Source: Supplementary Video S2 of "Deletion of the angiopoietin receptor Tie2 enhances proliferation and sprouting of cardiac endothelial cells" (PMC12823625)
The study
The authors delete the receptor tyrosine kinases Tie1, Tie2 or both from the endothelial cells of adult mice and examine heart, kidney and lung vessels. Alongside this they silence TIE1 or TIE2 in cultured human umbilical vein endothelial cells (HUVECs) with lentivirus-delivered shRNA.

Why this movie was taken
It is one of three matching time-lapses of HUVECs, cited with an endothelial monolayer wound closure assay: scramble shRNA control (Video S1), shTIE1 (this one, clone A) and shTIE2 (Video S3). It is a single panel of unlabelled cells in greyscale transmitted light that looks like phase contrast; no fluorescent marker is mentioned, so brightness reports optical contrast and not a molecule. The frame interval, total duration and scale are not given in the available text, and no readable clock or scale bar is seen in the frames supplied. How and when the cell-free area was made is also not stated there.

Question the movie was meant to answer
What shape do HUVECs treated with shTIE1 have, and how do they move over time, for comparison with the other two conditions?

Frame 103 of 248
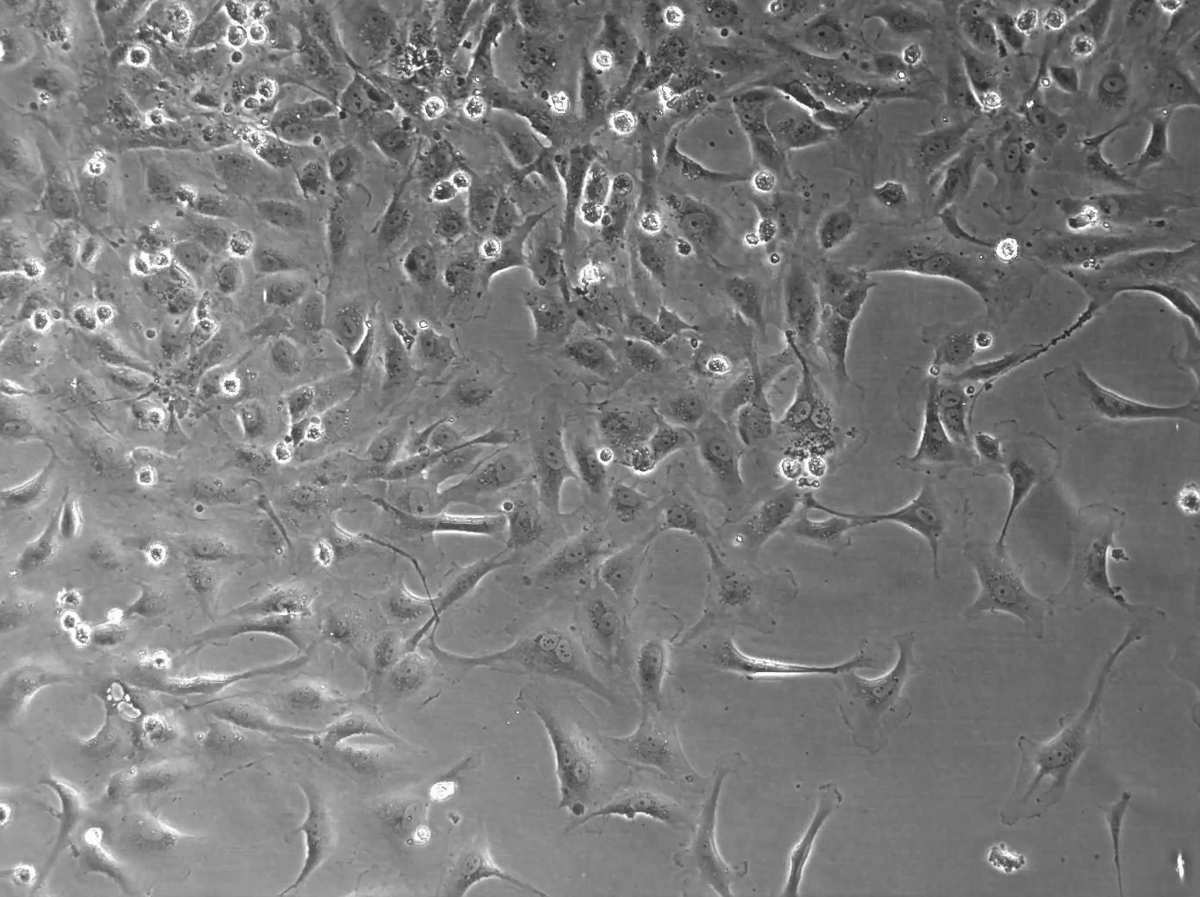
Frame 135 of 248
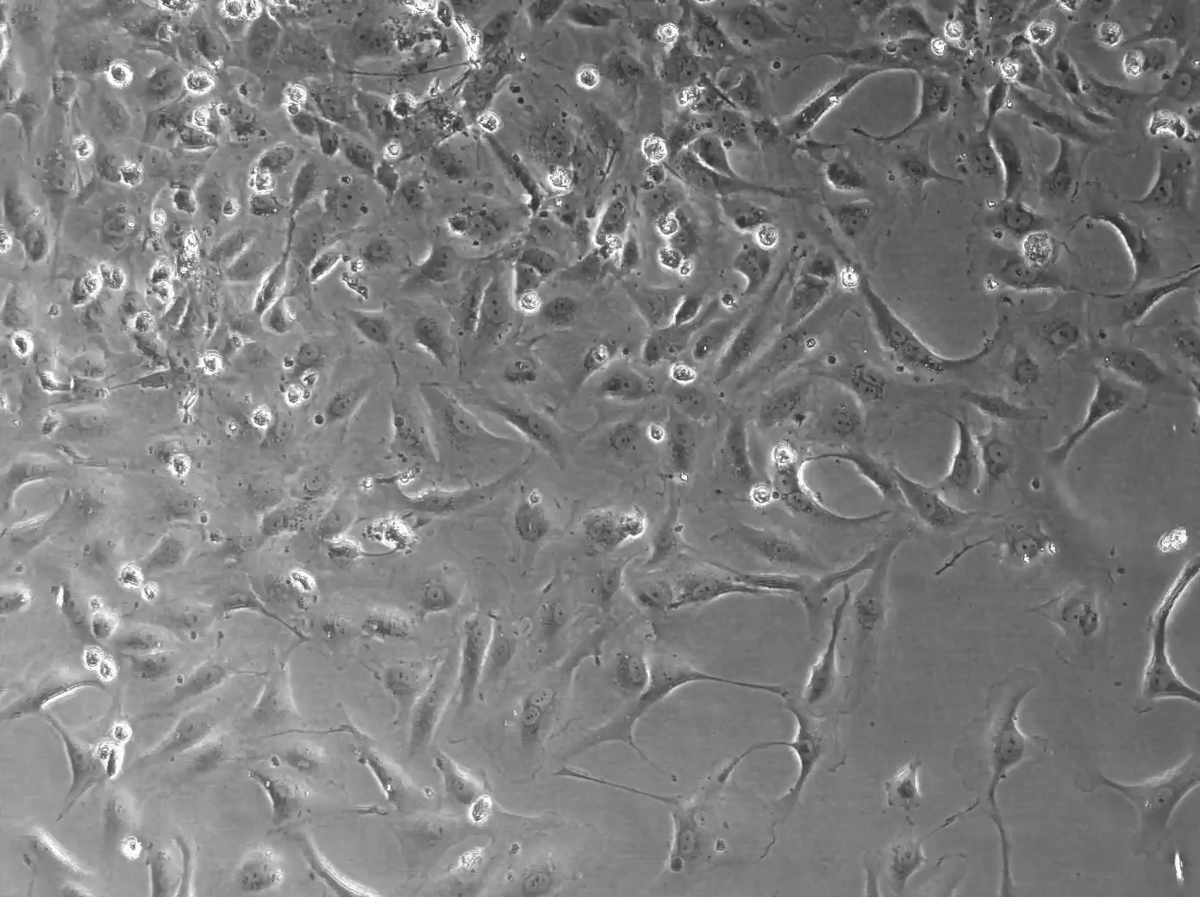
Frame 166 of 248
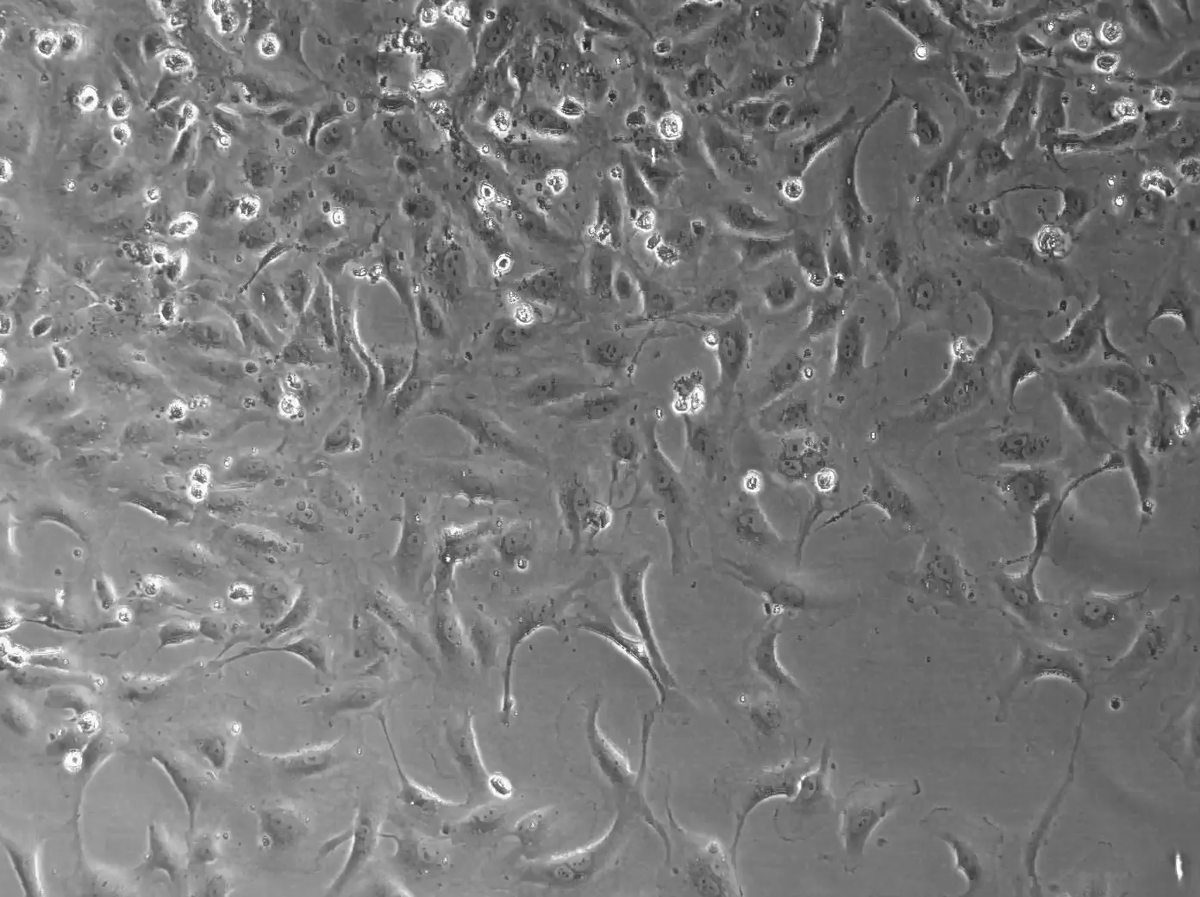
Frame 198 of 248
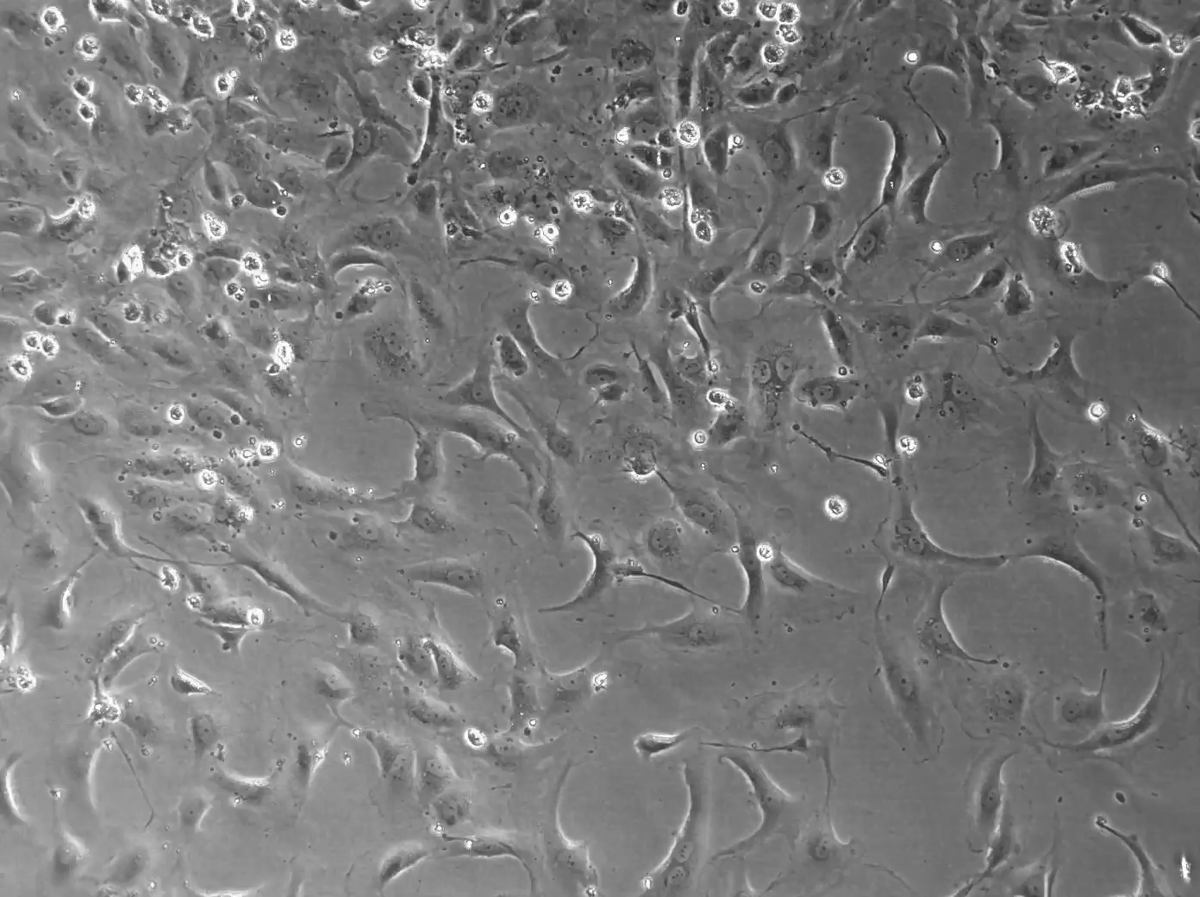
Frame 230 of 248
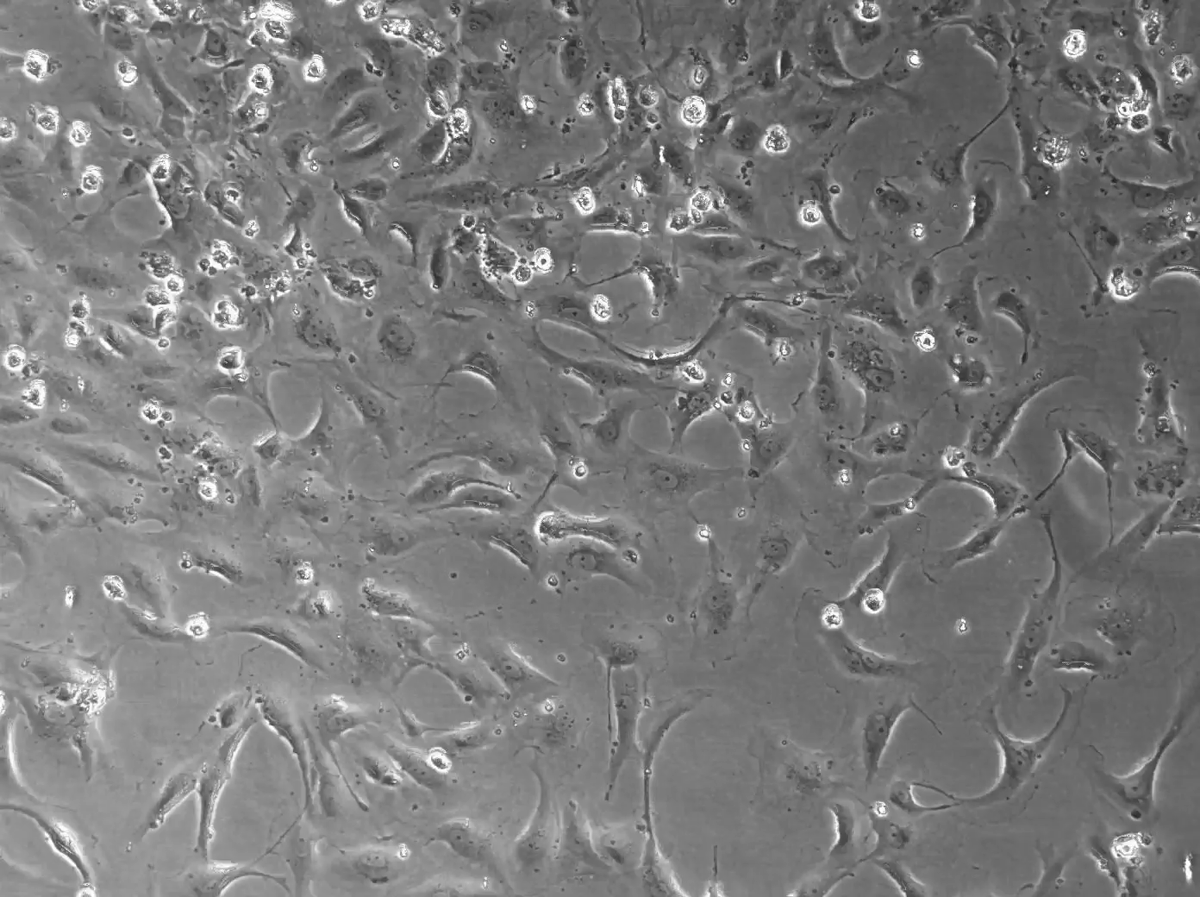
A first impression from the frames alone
Gaps inside the crowded layer open one after another, on the whole farther down the patch. Seen: a two-lobed opening (149) becomes one nearly circular hole (156). It closes as an oval opens just below (163-166). Further openings appear lower down (177, 184, 191) and end as a broad bare area (198), which fills by 205. Position is not strictly monotonic: the gap at 184 lies back near the site of the 163-166 gap. The notes treat these as repeated local failures; the possible order in space and time is the extra point. Inference: failure of one set of contacts may load the next, so a defect is handed on through the sheet. Alternatively cells are drawn toward each repair and leave a deficit behind. Either would mean a mechanically coupled but poorly adhesive layer.

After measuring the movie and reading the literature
Cell-layer gaps open and reseal; relay unproven
Holes about a cell or more wide open and reseal within hours in a crowded layer of TIE1-silenced vessel-lining cells, but tests for one hole handing the defect to the next were negative at most settings and no more positive than in the control movie, so the reported sequence is not established.

The proposed relay needs three things: new gaps near recently closed ones, a downward order, and absence in controls. None is secured, and one result speaks for it. At one of seven detection thresholds, 21 of 30 testable new gaps lay within 150 px of a recently closed gap (14.5 expected, p 0.003), and the downward share was raised. At the other six thresholds there was no significant excess. The scramble control showed the same kind of signal, as strongly or more so (46 of 56 against 33.2 at one threshold). Weak clustering of gaps may therefore exist, or a moving gap may sometimes be counted twice; neither points to TIE1.

What is seen is plain. In the crowded patch a small hole appears at frame 141, and two holes separated by a strip merge by 150-151 into one circular hole, shut by 161-163. An oval hole about 120 px away is open at 161 and closed by 168-170. Frame repeats (99 of 248) reduce the passage to about 38 images, or 9.5 hours. At least four other gaps are open at overlapping times, and the openings named at 184 and 198 are largely one bare region above a single retreating cell edge.

Within frames 142-205, 10 of 18, 4 of 12 and 7 of 11 new gaps at three thresholds lay near a recent closure, against 10.1, 6.0 and 4.5 expected. Power here is low: half of all gaps would have to be handed on for detection in 40-75% of trials, so only frequent hand-over is disfavoured. Birth height shows no downward trend in the window; over the longer run it goes upward at two of three thresholds.

Mechanism is untested. Tissue expansion before gap birth was positive in 2 of 21 tests at inconsistent lags, and did not build at the oval. Cells drift down the picture about 1.5-2 px per image, which can make a lasting gap seem to descend.

Cells were trypsinised and plated subconfluent on uncoated plastic, so loose cohesion is expected. In the passages read, the paper describes elongation and migration, not gaps; the Fig. S4 image could not be opened. Spontaneous HUVEC gap turnover is known (PMC6497229), as is resealing by lamellipodia (PMC12454053).

Conclusion: real gap turnover; a sequence that is not established. The pair at 160-161 is one event. Density-matched movies with a junction marker would decide.

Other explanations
1. Load hand-over between contacts, occasional (about 15%). For: 21 of 30 against 14.5 at threshold 3.0; the oval opens within one or two images of the first hole closing. Against: null at six neighbouring thresholds; scramble equally or more positive. Hand-over as the usual rule, about 3%.
2. Cells drawn into a repair leave a deficit (about 10%). For: positive divergence before births in 2 of 21 tests (p 0.001 at threshold 2.6 lag -2; 0.045 at 3.0 lag -4). Against: the lags disagree and the other 19 have p above 0.05. At the oval, divergence was +0.011 (158), -0.026 (160), +0.06 (161, after opening). The flow method recovered a 5 px shift and a 3% expansion.
3. One moving gap split by the detector into a closure and a new birth (about 40% that it produces the threshold-dependent signal). For: the signal weakened between the first test and the one excluding re-openings within 50 px, and the 184-198 region slides farther than 50 px. Not tested directly.
4. Bulk drift of the layer (about 50% that it contributes to the apparent descent). For: a check.
5. Imaging artefact: rejected; the holes have halos and persist over several distinct images.
6. TIE1-specific weakness: not testable; scramble also gaps.

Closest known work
Nearest: PMC6497229 (opened by passages). Spontaneous gaps open and close in HUVEC monolayers on glass, with frequency and lifetime measured and modelled. Same: spontaneous reversible gaps. Differs: micrometre-scale gaps at vertices and borders over 2 h; the passages describe load shifting between adhesion sites within a junction, not between gaps.
PMC12454053 (opened): gap and lamellipodium cycles in TNF-treated HUVECs. Same: open-and-reseal cycling. Differs: inflammatory stimulus, no TIE1.
PMC13469578 (opened): simulated monolayers whose holes grow, shrink and nucleate again. Differs: model only.
PMC7815704 and PMC4316742: abstracts only.
Left as new: only that larger, hours-long gaps occur in sparse-plated TIE1-silenced HUVECs; since scramble also shows gaps, no TIE1 link is claimed.

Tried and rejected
Two gap segmentations missed halo-rimmed gaps and were replaced. The first proximity test used drift correction that was following cells, not the stage; redone without it and without re-openings within 50 px. The first power test (25% planted hand-over found in 80% of runs for the median test, only 23% for direction) used all 38 events and overstated power for the window, so window power was computed. A full time shuffle could confuse slow filling of the field with hand-over, so times were jittered by +/-10, 15 and 20 images and seven thresholds were used. Local expansion before gap birth: 21 tests, 2 positive at inconsistent lags. My earlier statement that scramble gaps are 'fewer' is withdrawn: the detector counted 58-88 there against 32-42 in the main movie, though regions, thresholds and contrast differ and flat cells can be miscounted. Comparison of rates was dropped.

